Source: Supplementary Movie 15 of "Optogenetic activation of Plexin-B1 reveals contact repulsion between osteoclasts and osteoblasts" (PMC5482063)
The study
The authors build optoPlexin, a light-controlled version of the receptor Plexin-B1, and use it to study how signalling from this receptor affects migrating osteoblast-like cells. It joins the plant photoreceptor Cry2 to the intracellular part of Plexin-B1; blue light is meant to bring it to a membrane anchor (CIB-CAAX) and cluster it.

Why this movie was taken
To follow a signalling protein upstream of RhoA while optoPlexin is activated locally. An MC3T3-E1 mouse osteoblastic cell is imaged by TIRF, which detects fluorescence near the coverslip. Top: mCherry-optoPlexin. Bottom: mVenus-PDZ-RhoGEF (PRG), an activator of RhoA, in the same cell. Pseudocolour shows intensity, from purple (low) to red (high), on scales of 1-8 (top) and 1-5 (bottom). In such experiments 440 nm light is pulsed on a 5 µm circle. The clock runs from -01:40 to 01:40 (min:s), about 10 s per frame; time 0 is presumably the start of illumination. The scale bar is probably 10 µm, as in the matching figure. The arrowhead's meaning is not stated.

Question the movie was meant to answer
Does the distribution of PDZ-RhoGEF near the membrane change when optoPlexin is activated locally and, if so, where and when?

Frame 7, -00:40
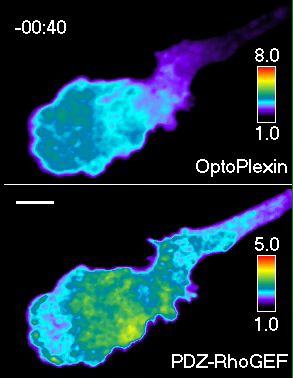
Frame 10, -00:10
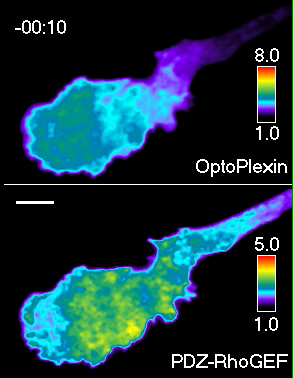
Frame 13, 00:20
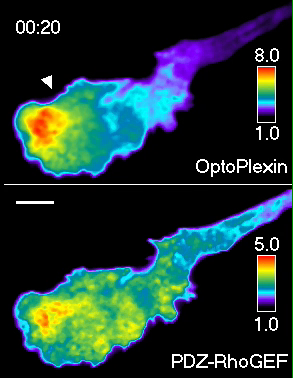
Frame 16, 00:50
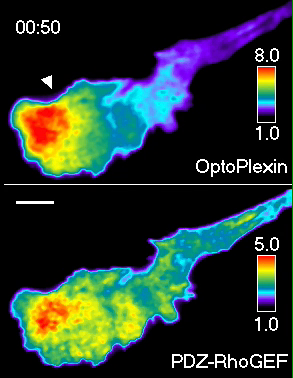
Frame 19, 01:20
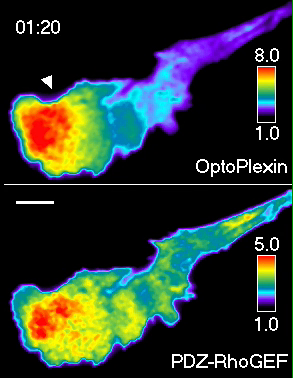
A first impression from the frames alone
The long-lived PDZ-RhoGEF flank hotspot appears to dissolve as the front recruits the GEF. In the frames, one flank spot is the cell's strongest PDZ-RhoGEF site through the baseline and still stands out at 00:00. By 00:10 to 00:20 it looks flatter and merges into an even mid-body, while the formerly poor front becomes the peak. Note 4 said the mid-body changed little overall, but loss of this spot could be masked in that average. Inference: receptor clusters may compete for a limited or exchangeable GEF pool, so local activation would also remove GEF from its resting site. Bleaching or membrane lifting could look similar.

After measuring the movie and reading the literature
RhoGEF flank spot lags but does not dissolve
In the one cell filmed, a bright patch of the RhoA activator PDZ-RhoGEF does not drain away when the receptor is switched on at the front; it stops brightening while the area around it catches up, so it stands out less.

The proposal was that switching on optoPlexin at the front pulls PDZ-RhoGEF out of a long-lived patch on the opposite flank. The decisive controls (an inert membrane marker, a no-light run and a second cell) do not exist here, so the cause cannot be tested. What can be tested is whether the patch loses GEF.

The patch is real: the brightest PDZ-RhoGEF site in 11 of 11 frames up to time 0, overtaken by the front at the next frame. It does flatten. Against rings kept inside the cell, its prominence falls from 0.35±0.04 before light to 0.29 at 10-30 s, in the same direction for 5 of 5 ring sizes. My first measurement missed this because its ring touched the cell edge.

But the patch itself does not drain. Its level is 3.80 at time 0, then 3.79, 3.74, 3.74, 3.81, 3.93; the 2% dip is about baseline scatter. Removing a quarter or half of its excess would have brought it to 3.67 or 3.58; a 10% loss would be missed. The mid-body rises from 3.16 to 3.51, and maps show recruitment spreading inward from the front, with no sink at the patch. I infer that this filling-in, helped by the palette, looks like merging.

One result counts against a purely optical account. The patch falls 0.13 below its own rising trend in frames 12-14, at the 8th percentile of body sites, while optoPlexin there is ordinary (47th percentile). Its PDZ-RhoGEF/optoPlexin ratio drops from 1.09 to 1.02. A mild draw on a shared pool would do this. Against that, the ratio holds at the neck and rear body, the body as a whole has no deficit at that time, and both channels drift upward before light and level together at the neck.

The only other PDZ-RhoGEF movie found, S10, uses whole-cell light: 12 of 12 bright sites gain GEF on activation. It cannot test local competition.

The paper reports only recruitment at the front; its line-scan avoids the flank, and Fig. 6a still shows a yellow flank after light. Supplementary Figs 11, 13 and 15 concern whole-cell light. The nearest outside study opened concerns RhoA sequestration by PDZ-RhoGEF (PMC12113259).

Conclusion: in one cell, a patch that stops brightening and loses contrast; dissolution is not supported, and competition is possible but untested.

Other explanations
1) Limited GEF pool, front draws GEF from the spot or slows its supply (about 13%). For: the PDZ-RhoGEF-specific lag; climb 0.048 -> 0.004 per 10 s with best break at frame 11, though the range is 9-17; PDZ-RhoGEF/optoPlexin at the spot 1.09 -> 1.02 -> 0.99; climbs also stop at neck and rear body. Against: no absolute fall; the ratio does not fall at neck (1.02 -> 1.03) or rear body (1.37 -> 1.37) in f12-15; body median shows no deficit in f12-14; tail PDZ-RhoGEF rises. OptoPlexin is itself recruited, so the ratio is not a clean membrane correction. 
2) Spreading or focus drift levelling off near time 0: may add to the plateau, not separable. For: both channels climb before light, both level at the neck at frame 12.5; S10 also climbs in both channels before light, PDZ-RhoGEF 2.17 -> 2.32 and optoPlexin 2.94 -> 3.06. Against: optoPlexin at the spot keeps rising to frame 17. 
3) mVenus bleaching: not the cause of a loss, since summed signal rises 32140 -> 48610; a small contribution to the lag is not excluded (Fig. 3b,c show small PDZ-RhoGEF falls with Cry2 alone and delPBD). 
4) Local membrane lifting: unlikely at f11-14 because optoPlexin at the spot keeps pace with the body. 
5) Saturation: front only (about 5.0).

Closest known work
PMC5482063 (source, opened: passages and figures): same movie and front recruitment; does not discuss the flank spot. 
PMC12113259 (opened, passages), nearest outside paper: local optogenetic recruitment of PDZ-RhoGEF DH-PH, with phenotype set by basal GEF level and RhoA sequestered by the PH domain. Same GEF, local light; the passages read do not report GEF leaving or ceasing to build up at a resting site. 
PMC13279283 and PMC10393062 (not opened, search abstracts only): long-range Rho/Rac polarity, and an Opto-RhoGEF toolbox. 
Left as new: only an unreplicated lag at one resting site in one cell.

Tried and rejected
First ring measure, rejected because edge pixels hid the fall in prominence; replaced by five interior rings. Regression to the mean: not supported, change correlates +0.22 with initial brightness. A 'tail streak' disc was dropped because it missed the streak; the difference map was used. Tests that cannot be run: raw intensities, inert membrane marker, no-light control, photoconversion. In S10, 2 of the 12 sites do not stay simple: (158,87) rises 3.68 -> 4.64 then 3.96, and (107,49) rises 3.08 -> 3.38 then falls to 2.64, below its start; cause not tested.

